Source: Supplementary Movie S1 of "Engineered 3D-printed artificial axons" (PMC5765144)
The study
The authors 3D-print arrays of soft polymer fibres that imitate the shape, stiffness and surface chemistry of neuronal axons, seed them with rat oligodendrocyte precursor cells (OPCs), the cells that give rise to myelinating oligodendrocytes, and study how the cells respond to the fibres.

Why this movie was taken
It is part of the basic test of OPC behaviour on the printed material. OPCs from Sprague Dawley rat mixed glial cultures are filmed live on day 1 after seeding, on fibres of the stiffer pHEMA hydrogel ink (about 333 kPa, nominal diameter 10 µm) coated with poly-D-lysine, a nonspecific adhesion promoter. The fibres are printed as a multi-layer log-pile on glass. Single panel, phase contrast, 40x, no fluorescent marker; grey levels do not report any molecule. 37 °C, 5% CO2. One frame every 3 min for 1 h (21 frames). No clock, scale bar or labels are visible in the frames seen, and the paper does not label which parts of the repeating pattern are fibres and which are gaps.

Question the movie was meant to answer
How do OPCs behave on the artificial axons over one hour, in position, shape and contact with the fibres?

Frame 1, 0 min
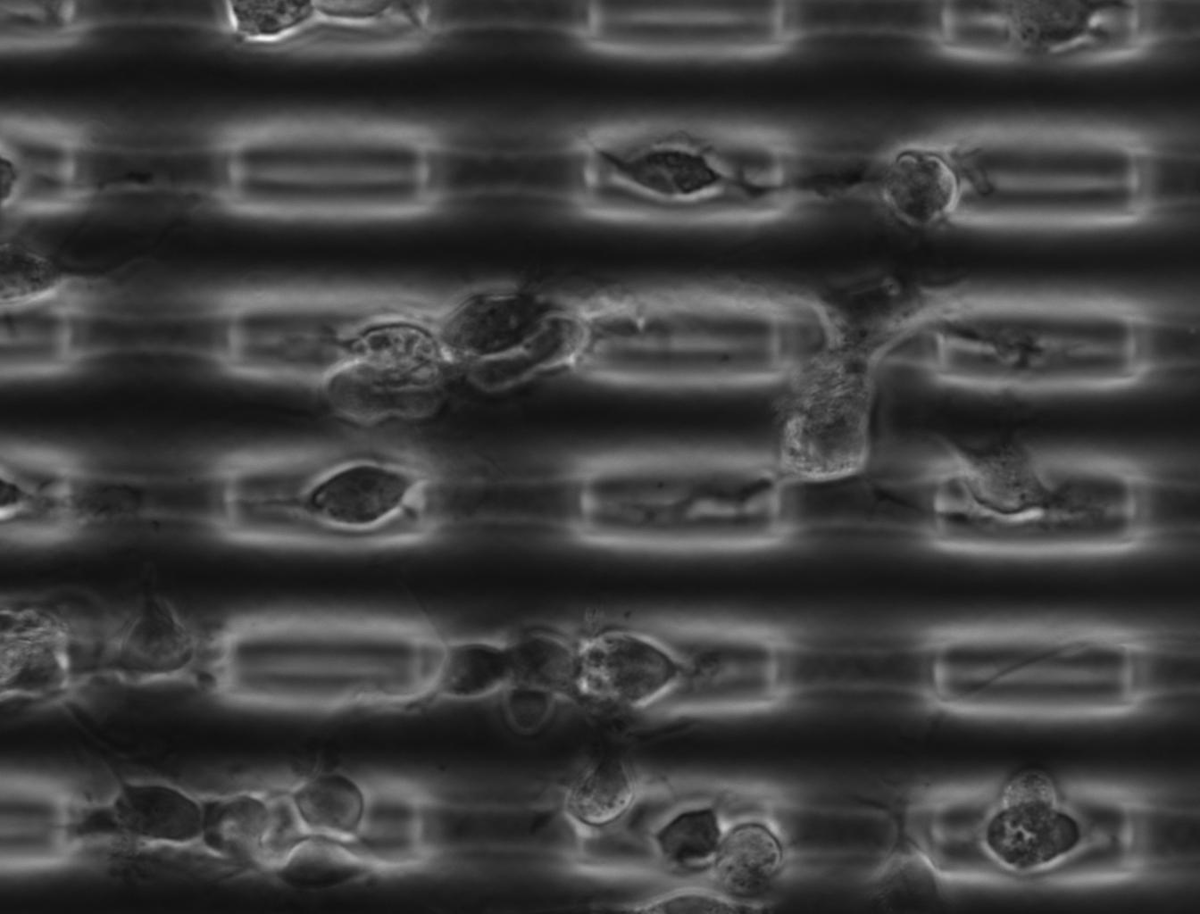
Oligodendrocyte precursors are migratory glial cells that, in the brain, probe their surroundings with actin-driven process tips, settle against axons and eventually differentiate and wrap them in myelin. Here the axon is replaced by a stiff pHEMA fibre that carries no axonal signals. Polycationic poly-D-lysine holds the cells by charge, so the hour tests what the cells do with geometry, stiffness and nonspecific adhesion alone. One day after seeding is too early to expect myelin-like wrapping.

The cells have already attached, but in mixed states. Several are spindle-shaped, with a compact soma and thin processes drawn out along the long axis of the lattice, as in the lens-shaped cell in the close-up, so the scaffold is probably guiding their polarity. One larger cell bridges neighbouring rows, its broad body narrowing to a neck that splits into two arms, which suggests it is anchored at several points. Others are rounded, singly or in clumps; these may be weakly attached, preparing to divide or dying, and one frame cannot separate these. Clumping could reflect seeding, division or cell–cell adhesion. Because the log-pile is layered and phase contrast gives no depth, whether a soma sits on a fibre or in a gap remains open, and some faint processes may simply lie out of focus.

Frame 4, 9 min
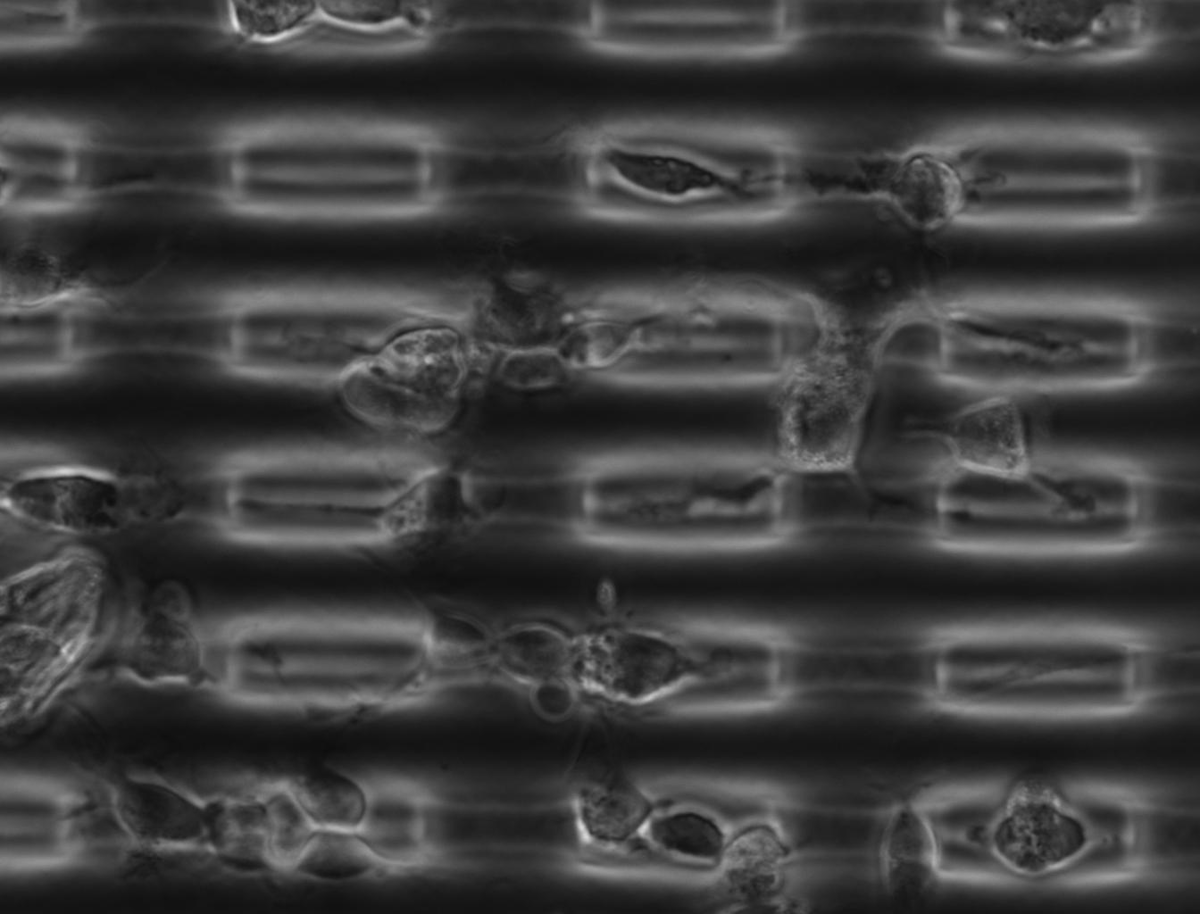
The OPCs are actively migrating, and movement along the lattice is strongest in one row. The lens-shaped cell moves its soma most of a body length along the row in 9 min, while its rear process stays attached and lengthens into a thin trailing fibre. A second cell in that row enters in the same direction, mostly after 3 min. This fits adhesion and pulling at the front, with the soma drawn forward, probably by actomyosin, and the tail releasing late.

Guidance is not strict, though. The angular cell on the far side withdraws from its compartment and crosses toward the neighbouring row, keeping an arm in the old one, and the large ridged cell spreads across rows. Meanwhile the two-armed bridging cell barely shifts, consistent with multi-point anchoring. Such different paths over a fixed lattice argue against drift.

The central clump loosens: its darker member moves away and blurs, probably by changing height, while its partner separates into two rounded bodies. Without a visible furrow sequence, I would not call this division.

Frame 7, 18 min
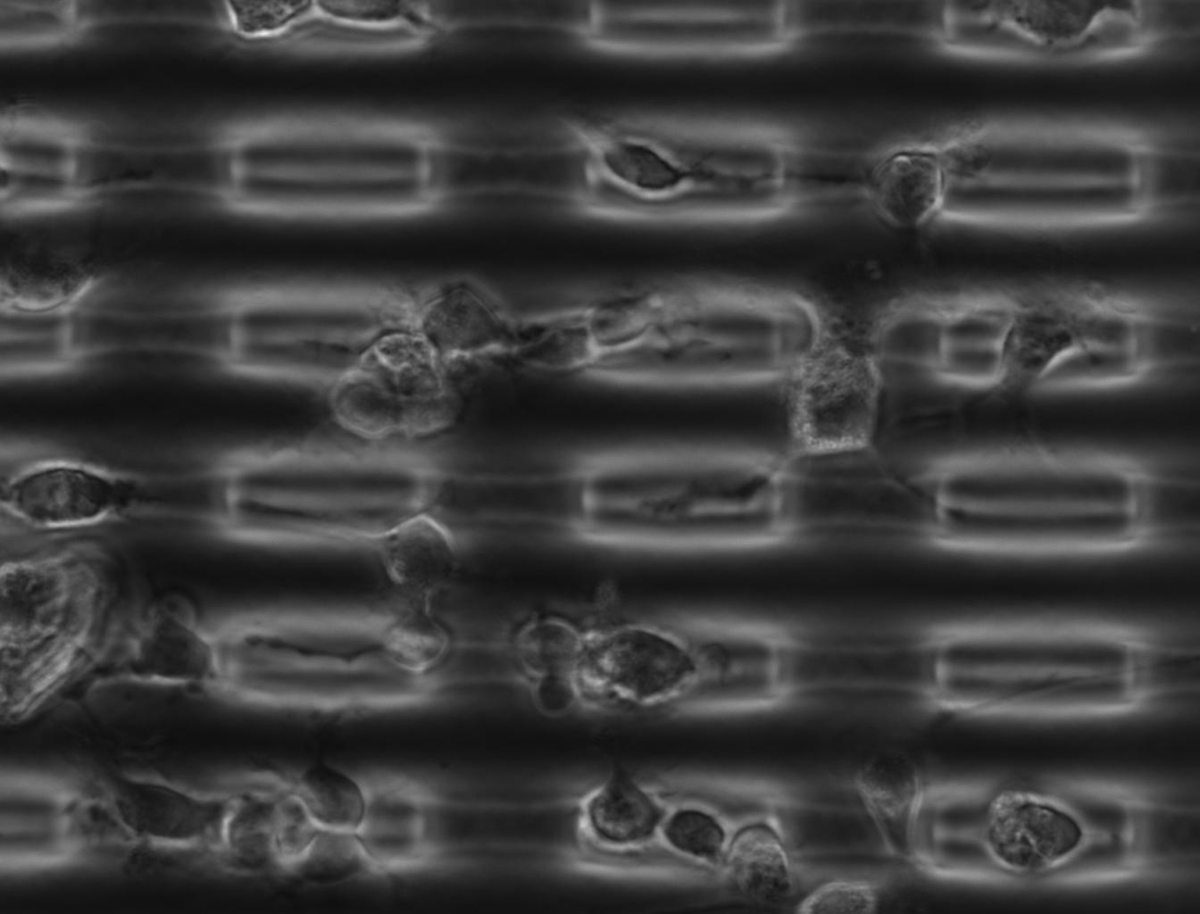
The OPCs now move mostly between rows, and the cells that had been advancing along the lattice change course. The angular cell still spans two rows at 12 min as its old arm shortens; by 18 min its soma lies in the neighbouring compartment, trailing faint processes. Most of the transfer takes only about 6 min, which fits slow building of new adhesion, then tail release and quick contraction, probably by actomyosin.

The lens-shaped migrant itself turns out of its row from 12 min, keeping its thin trailing process there as a tether. It reaches toward a small neighbour that detaches from its chain and ends joined to it by a thin strand; since both bodies existed beforehand, this is contact rather than division. Near the field's far edge, another cell pushes its soma up between rows and by 18 min is joined to a fine line already lying in the next compartment.

The follower stays in the migrant's old row, a spindle two rows away shortens while one end stays put, and the bridging cell compacts but holds its anchors. The clump's dark member returns to focus against the large neighbouring cells, so it has exchanged partners. Geometry guides these cells without confining them, and none shows wrapping.

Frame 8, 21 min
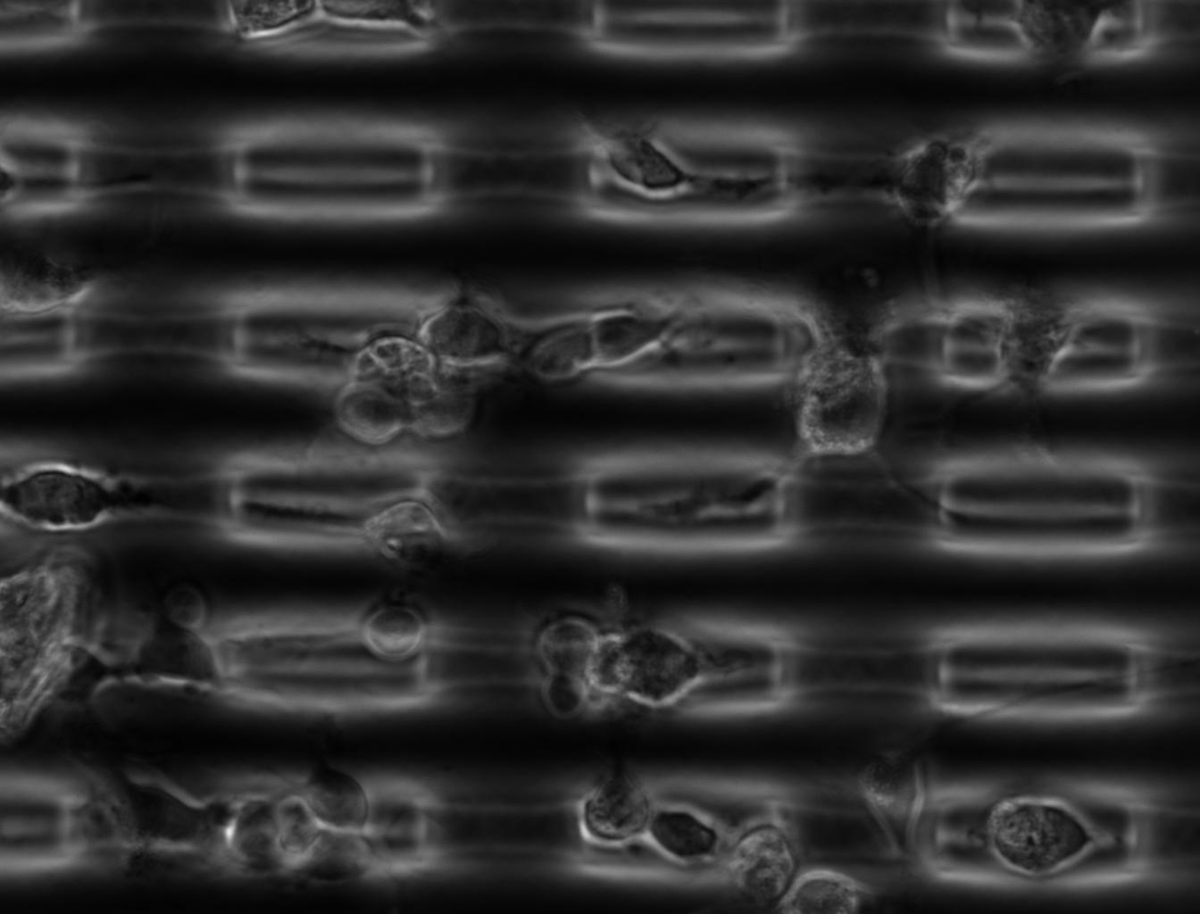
The OPCs' crossings between rows prove reversible. The lens-shaped cell, which had reached out to its small neighbour, pulls its soma partway back toward its original row, along the tether it had kept there. The strand between the two is no longer visible, and the neighbour stands apart as a smooth sphere. The contact was therefore probably weak and transient, and the tether's older adhesions won the pull.

Other cells commit to the lattice axis: an isolated cell draws in the rounded cap at its side and smooths into a pointed lens, and another extends a process along its row, both consistent with renewed polarisation.

The round cell linked by a strand to the spindle two rows from the returning cell advances slightly and becomes irregular, with small spherical bulges on its far side and a thin process toward the next row. The bulges may be blebs from cortical contraction during movement; early death is also possible. The bridging cell rounds its body yet keeps its upper arms and lower strands, so it probably remains under tension from several anchors.

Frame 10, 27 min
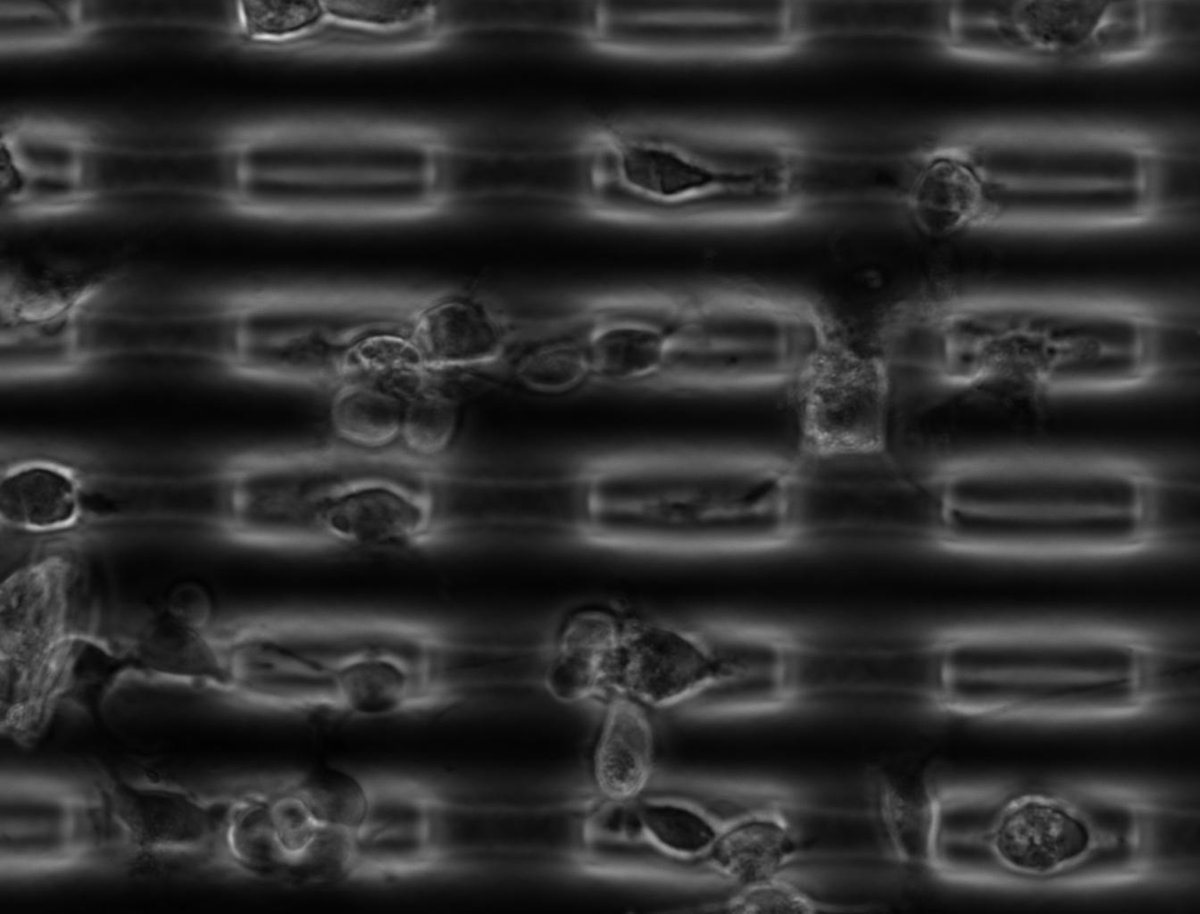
The OPCs keep exchanging adhesions, and the clearest case is a new crossing. A cell at the end of a chain pulls to a point toward the next row by 24 min, then lengthens and moves its soma into the space between rows, its tip meeting the large pair there by 27 min. Traction from an attached leading process would explain this order; whether it adheres to the pair or to the scaffold beside it is unclear.

The returning cell finishes retracting and lies as a spindle in its original row. Its former neighbour quickly turns from a sphere into a pointed cell with a process along its row, then shifts across that row, so rounding was a reversible motile state there. Likewise, the blebbed cell loses its bulges and becomes compact as its strand thins, which weakens the early-death reading without excluding it.

Alignment is also reversible: two spindles round up again. The bridging cell squares off at its lower anchors, consistent with tension at its corners.

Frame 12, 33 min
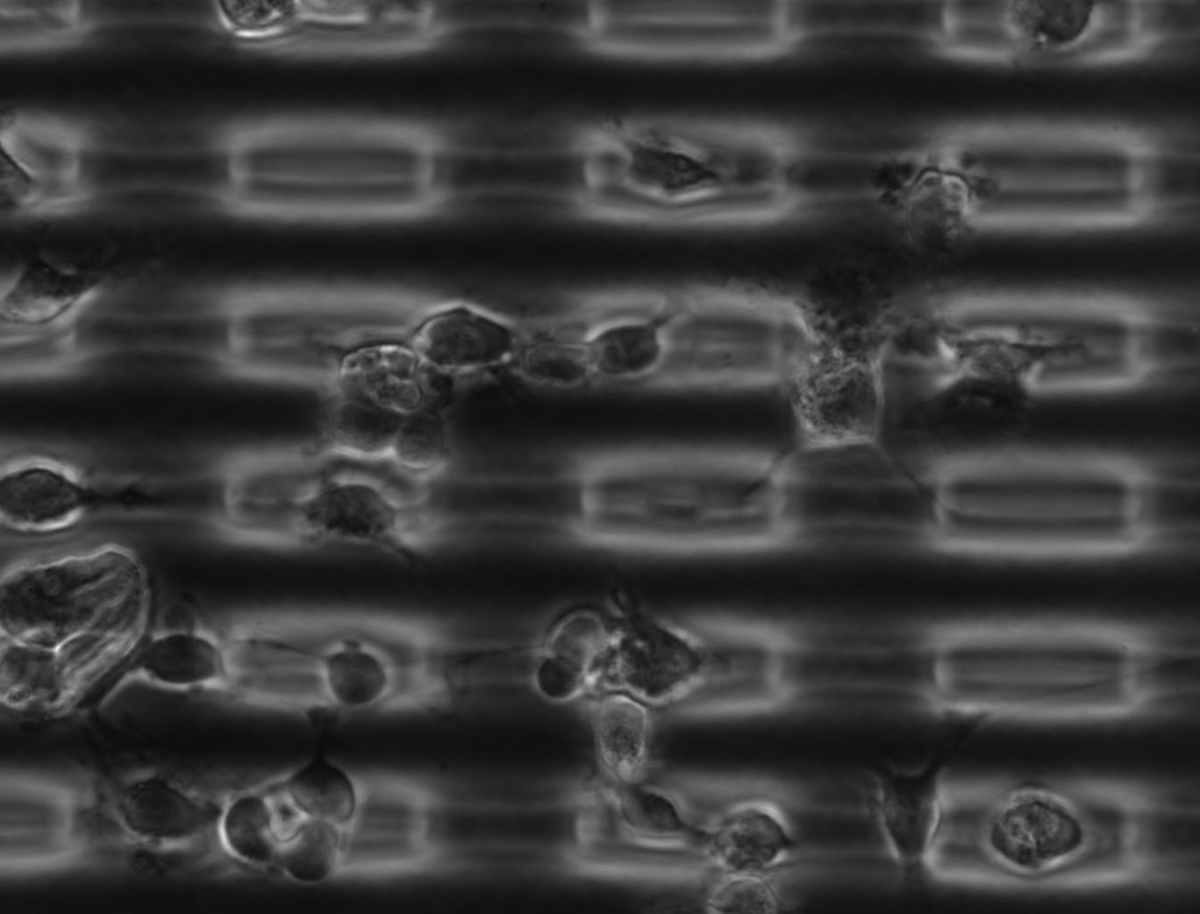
The OPCs keep remodelling their polarity and contacts, with the clearest changes already under way by 30 min. The spindle below the crossing cell pulls away from its rounded neighbour, leaving a thin strand, while a triangular cell beside the ridged mass retracts its corners and becomes ovoid. Both fit actomyosin contraction against ageing adhesions. A rounded clump member flattens into a lens along its row, pointing to the adjoining chain, and the cell at the far left edge lengthens its process along its own row. The formerly blebbed cell shifts toward the next row, where its thin process had pointed.

Near the field's far edge, the cell joined to a fine line in the neighbouring row now shows a forked outline; it had already been reaching across for at least 15 min, so this is not sudden growth. A focus shift between 30 and 33 min, visible in the lattice itself, probably sharpens it and the dark patches near the bridging cell. It may also exaggerate the ridged mass's expansion; internal boundaries now suggest that this "large ridged cell" could be several cells. The bridging cell's lower strands persist.

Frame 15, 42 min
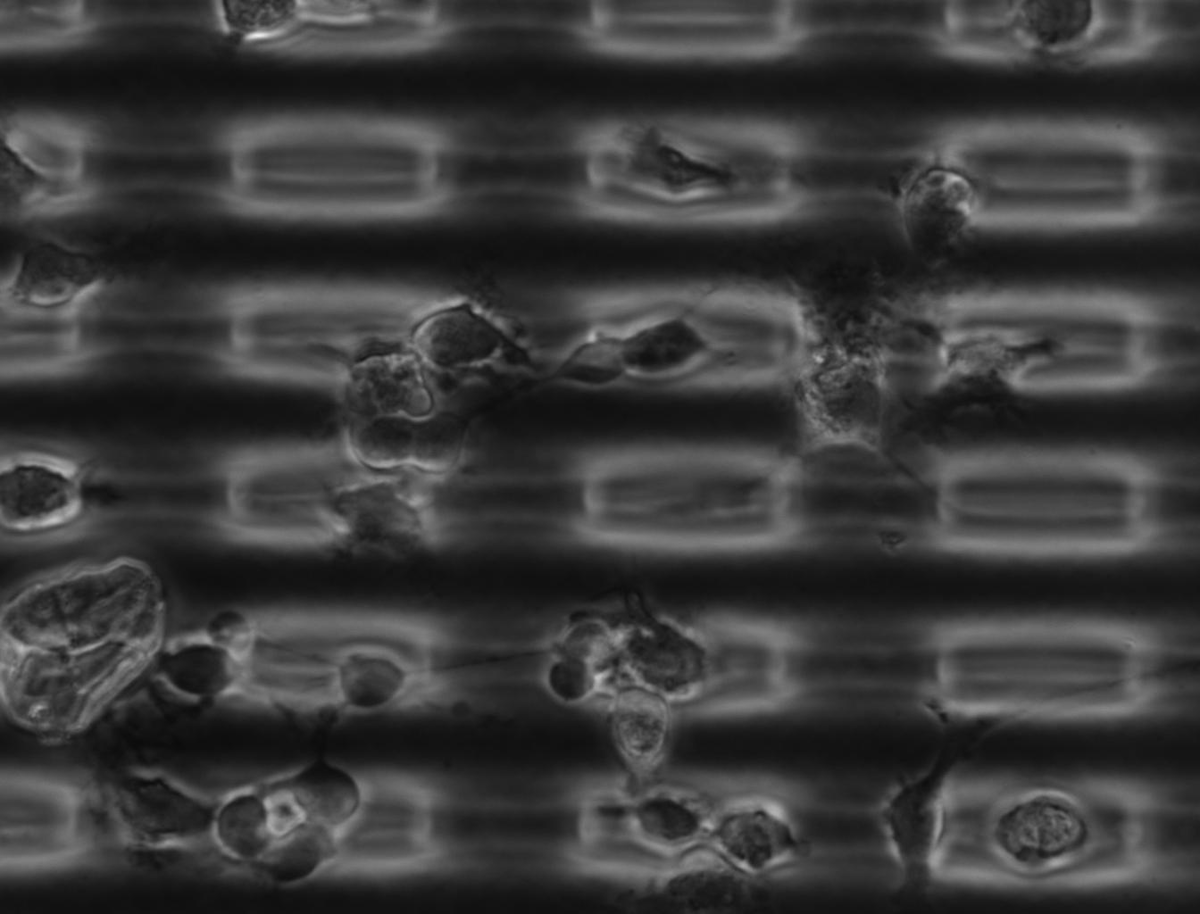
The OPCs are again moving along the lattice, now as a linked pair. The two cells at the end of the central chain advance away from the clump, and by 39 min a long, thin process runs back to it. By 42 min both are spindle-shaped, as expected if traction at the front is stretching an older attachment, although which cell owns the process is unclear.

The forked cell narrows its soma and thickens its trunk toward the next row, with a small side branch at the far end by 42 min. The trunk runs into the fine line along that row to which the cell was already joined by 18 min, so it is probably reinforcing and pulling on an old attachment rather than finding a new one.

Other cells differ: below the clump, the cell that crossed and returned goes from a smooth oval to a flat, ragged-edged sheet, while the formerly blebbed cell, now above the bridging cell, loses its side projections and rounds up. The left-edge cell shortens its recently extended process. The bridging cell's left lower strand fades, perhaps through release or defocus. The ridged mass smooths its outline, and its clearer internal boundary favours several cells.

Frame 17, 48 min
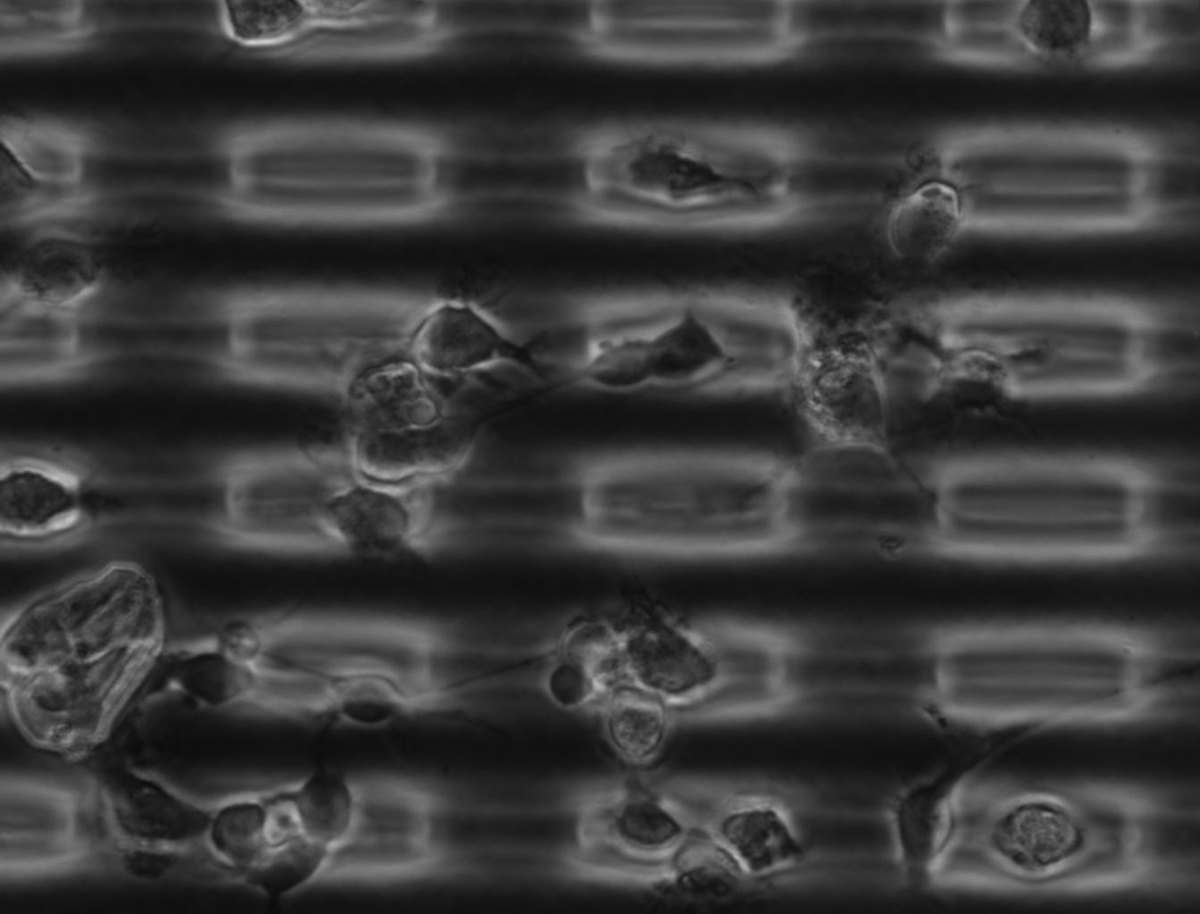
The OPCs keep their attachments while their bodies move, so adhesion and soma position are changing at different rates. The small cell that had been the crossing cell's brief partner slides to the edge of its row and flattens by 48 min into a small lens. Its strand to the large cells of the neighbouring chain persists and a fine process lies in the space between rows, though its owner is uncertain. This fits a cell hauling itself along established tethers. The ovoid cell beside the ridged mass draws out into a spindle along its row, still joined to the mass by a thick process.

The forked cell simplifies: its trunk now runs smoothly into the long process it already had along the neighbouring row, while the tip of its recent side branch is left isolated, probably a failed anchor. The formerly blebbed cell stays a compact oval above the bridging cell with small projections, which fits a live cell better than a dying one.

The linked pair advances only slightly and overlaps, still tethered behind. Spreading reverses below the clump, where the ragged sheet becomes compact. The two rounded bodies within the clump lose their sharp cleft, which further argues against division, although overlap could hide it.

